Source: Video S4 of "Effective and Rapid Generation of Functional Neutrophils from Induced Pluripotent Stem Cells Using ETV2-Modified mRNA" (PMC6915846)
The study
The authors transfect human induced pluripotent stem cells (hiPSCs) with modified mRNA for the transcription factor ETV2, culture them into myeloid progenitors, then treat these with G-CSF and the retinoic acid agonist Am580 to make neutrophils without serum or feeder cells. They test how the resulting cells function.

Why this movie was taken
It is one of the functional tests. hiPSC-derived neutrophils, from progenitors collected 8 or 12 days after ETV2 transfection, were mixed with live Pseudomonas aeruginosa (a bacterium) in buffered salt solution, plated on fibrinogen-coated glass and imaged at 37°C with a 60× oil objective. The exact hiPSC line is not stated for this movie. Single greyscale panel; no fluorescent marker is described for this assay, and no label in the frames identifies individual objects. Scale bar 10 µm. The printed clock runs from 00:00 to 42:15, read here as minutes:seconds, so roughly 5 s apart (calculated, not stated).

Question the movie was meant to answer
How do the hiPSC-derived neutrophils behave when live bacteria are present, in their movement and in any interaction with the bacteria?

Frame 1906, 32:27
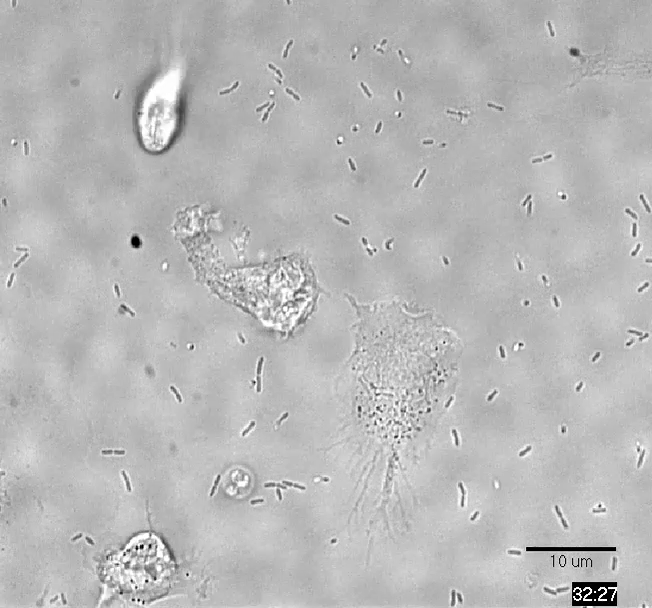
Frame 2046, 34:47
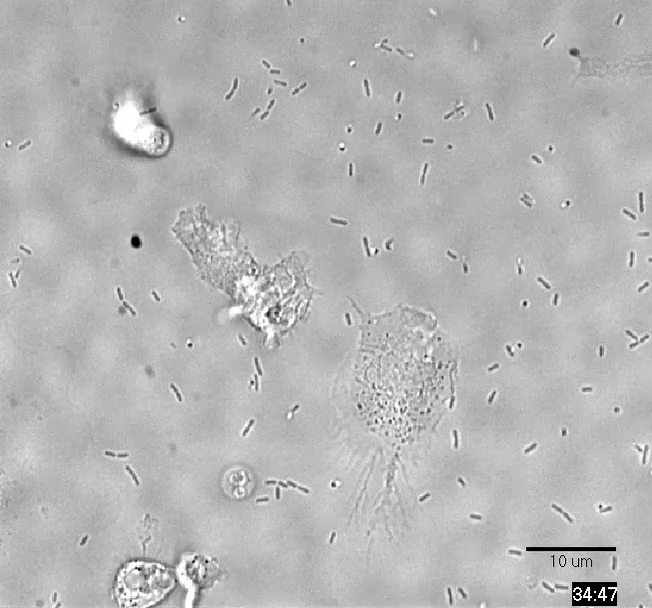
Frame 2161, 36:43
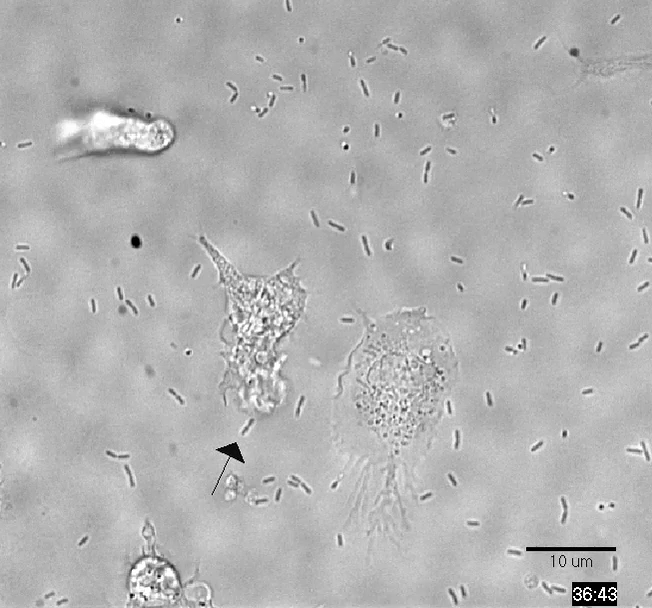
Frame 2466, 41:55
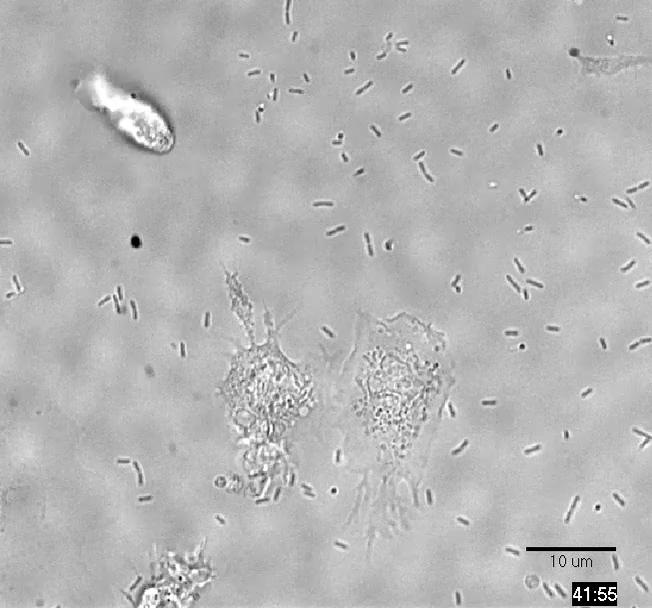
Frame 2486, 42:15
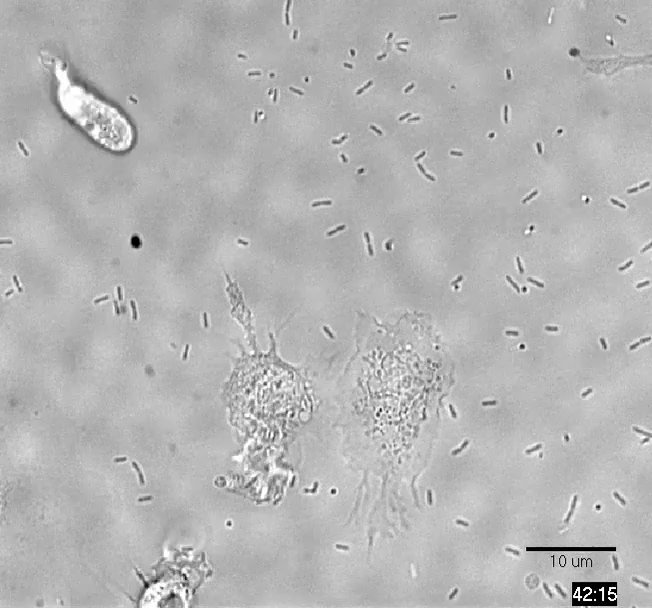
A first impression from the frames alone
A rod is wrapped and folded over, then comes back out and is later pushed ahead of the cell. The frames read for the notes show ruffles around and over the rod by about 37:54. The rod is clear again by 38:04, lies free by 38:39, and is pushed 2-3 µm ahead by 41:55. This is the cleanest evidence here that a cup-like structure can fail to close. Inference: weak receptor engagement without stated serum opsonins, mechanical escape of a stiff surface-attached rod, or bacterial interference with actin. It also shows that a rod vanishing under ruffles is not proof of uptake, which affects every other apparent capture.

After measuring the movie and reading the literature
Neutrophil ruffle covers a bacterium, then loses it
In one movie, one stem-cell-derived neutrophil briefly covers a Pseudomonas rod with its ruffling front, a rod that is probably the same one is then left lying free on the glass about 3 µm further on, and three minutes later it is pushed again and covered a second time as the movie ends.

Two things the claim needs are missing. No three-dimensional or membrane marker shows whether a cup formed, and tracking of the rod breaks for two or three frames under the ruffle. What follows is one event, 1 of 11 rods whose contact I followed; 7 others were lost from view after contact and 3 were unclear.

Neutrophils take up bacteria by extending membrane around them, but a ruffling front can also pass over or push a particle without swallowing it. The authors' arrowed rod lay still on the glass, 2.3 µm long and constricted as if dividing. The neutrophil touched it at about 36:50. It stayed visible at the edge of the folds until about 37:43, then became a short dark mark that a rod template cannot tell from ruffle texture. At 38:03 a rod of similar length and shape was outside the cell at the tip of a bright fold. It settled 2.9 µm from the starting place and lay there for three minutes, with no drift or splice. The front then pushed it another 2.7 µm in about 20 s and covered it again. The movie ends with its fate unknown.

Identity is probable, not proven. Dark segments link the two positions, but among similar texture, and forward and backward tracks do not meet. Two rods had gone under this front a minute earlier; length rules out one but not the other.

No ring is seen around this rod, whereas a ring precedes the disappearance of another rod in the flat cell. The simplest reading is that a protruding front overlapped and displaced a weakly held rod. Weak holding is inferred: the live-bacteria Methods passages mention no opsonin. A stalled cup remains possible. Bacterial interference is untested.

The paper says the cells 'chemotaxed to and phagocytosed' the bacteria and Fig 4C shows a different episode; neither supplement describes this one. The other three movies have no visible bacteria.

The kind of event is known: neutrophils push zymosan about 1 µm outward before engulfing it, and stalled uptake is established. What is left is one instance and one caution: this arrowed contact did not visibly end in uptake on that pass, so an arrowed contact alone should not be counted as ingestion.

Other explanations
1. A true cup that engaged, stalled and reopened (about 15%). For: folds beside and over the rod; short dark tilted mark at 2236. Against: no ring like that at frame 401 around another rod; ambiguous interval only 10-15 s. Cannot be excluded.

2. A different bacterium emerges (about 12%). For: two rods went under this front at 2086-2131, and the upper one measures 19.4±1.9 px, so length does NOT exclude it (its mask is partly merged with neighbours). 21.4 px is only near the 90th percentile of free rods (14.3±4.5, n=60), so about one in ten is as long. A dark spot lies beside the rod at 2206. Forward and backward tracks do not meet. Against: the lower rod is 14.9±0.6 px, too short; the emerging rod has a similar constriction and comes from where the arrowed one was last seen.

3. Bacterial interference with actin, for example type III secretion (about 2%): untested. The front keeps ruffling and engages another rod at its right side at the same time.

4. Closure then expulsion within 15 s (about 1%): no vacuole seen.

Artefact as sole cause: drift and splicing excluded.

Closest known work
Nearest: PMC3029235 (opened by passages): human neutrophils push zymosan outward about 1 µm before engulfing it, but not antibody-coated beads. Same: outward displacement by a protruding front. Differs: fungal particle stays with the cell and is engulfed; here a rod on glass is shifted 2.9 µm and left for 3 min.

PMC2991294 (opened by passages): incomplete ligand coating gives partial uptake; cups stall near half engulfment. Differs: model and coated particles.

PMC3791455 (opened by passages): macrophages lift surface-bound E. coli without opsonin by hook and shovel; filopodium bonds ultimately broke without pickup at that stage. Differs: macrophages, fimbriated E. coli.

PMC5496873 (opened by passages): neutrophils engulf Acinetobacter immediately after contact; the passages read describe no release.

PMC7948798 and PMC11410268: abstracts only.

LEFT AS NEW: only the instance, one Pseudomonas rod and one iPSC-derived neutrophil. I found no paper on it, in 7 title-and-abstract searches.

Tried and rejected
Threshold tracking jumped to cell texture at 2191 (a first run printed nothing), so I used a rotated rod template from both ends with ruffle texture as noise level. Its forward and backward tracks do not meet and its late track fails from 2451; those positions were not used. The segment list across the gap is suggestive, not proof. Lengths near 10 px at 2436 and 2441 are one half of a rod split at its constriction. Length as an identity test: incompatible with the lower of two earlier rods, compatible with the upper. A rod at the cell flank at 1156-1191 was not counted as a release because it may be a swimmer landing. A second rod near the 25:24 arrow seems to be shifted outward about 3 µm, but may be confused with a retraction fibre; counted as possible only. Positive control: another rod is ringed at frame 401 and then gone, one is covered and lost at 461-481. A rod under thin lamella at 261-301 stays visible, so thin overlap alone need not hide a rod.

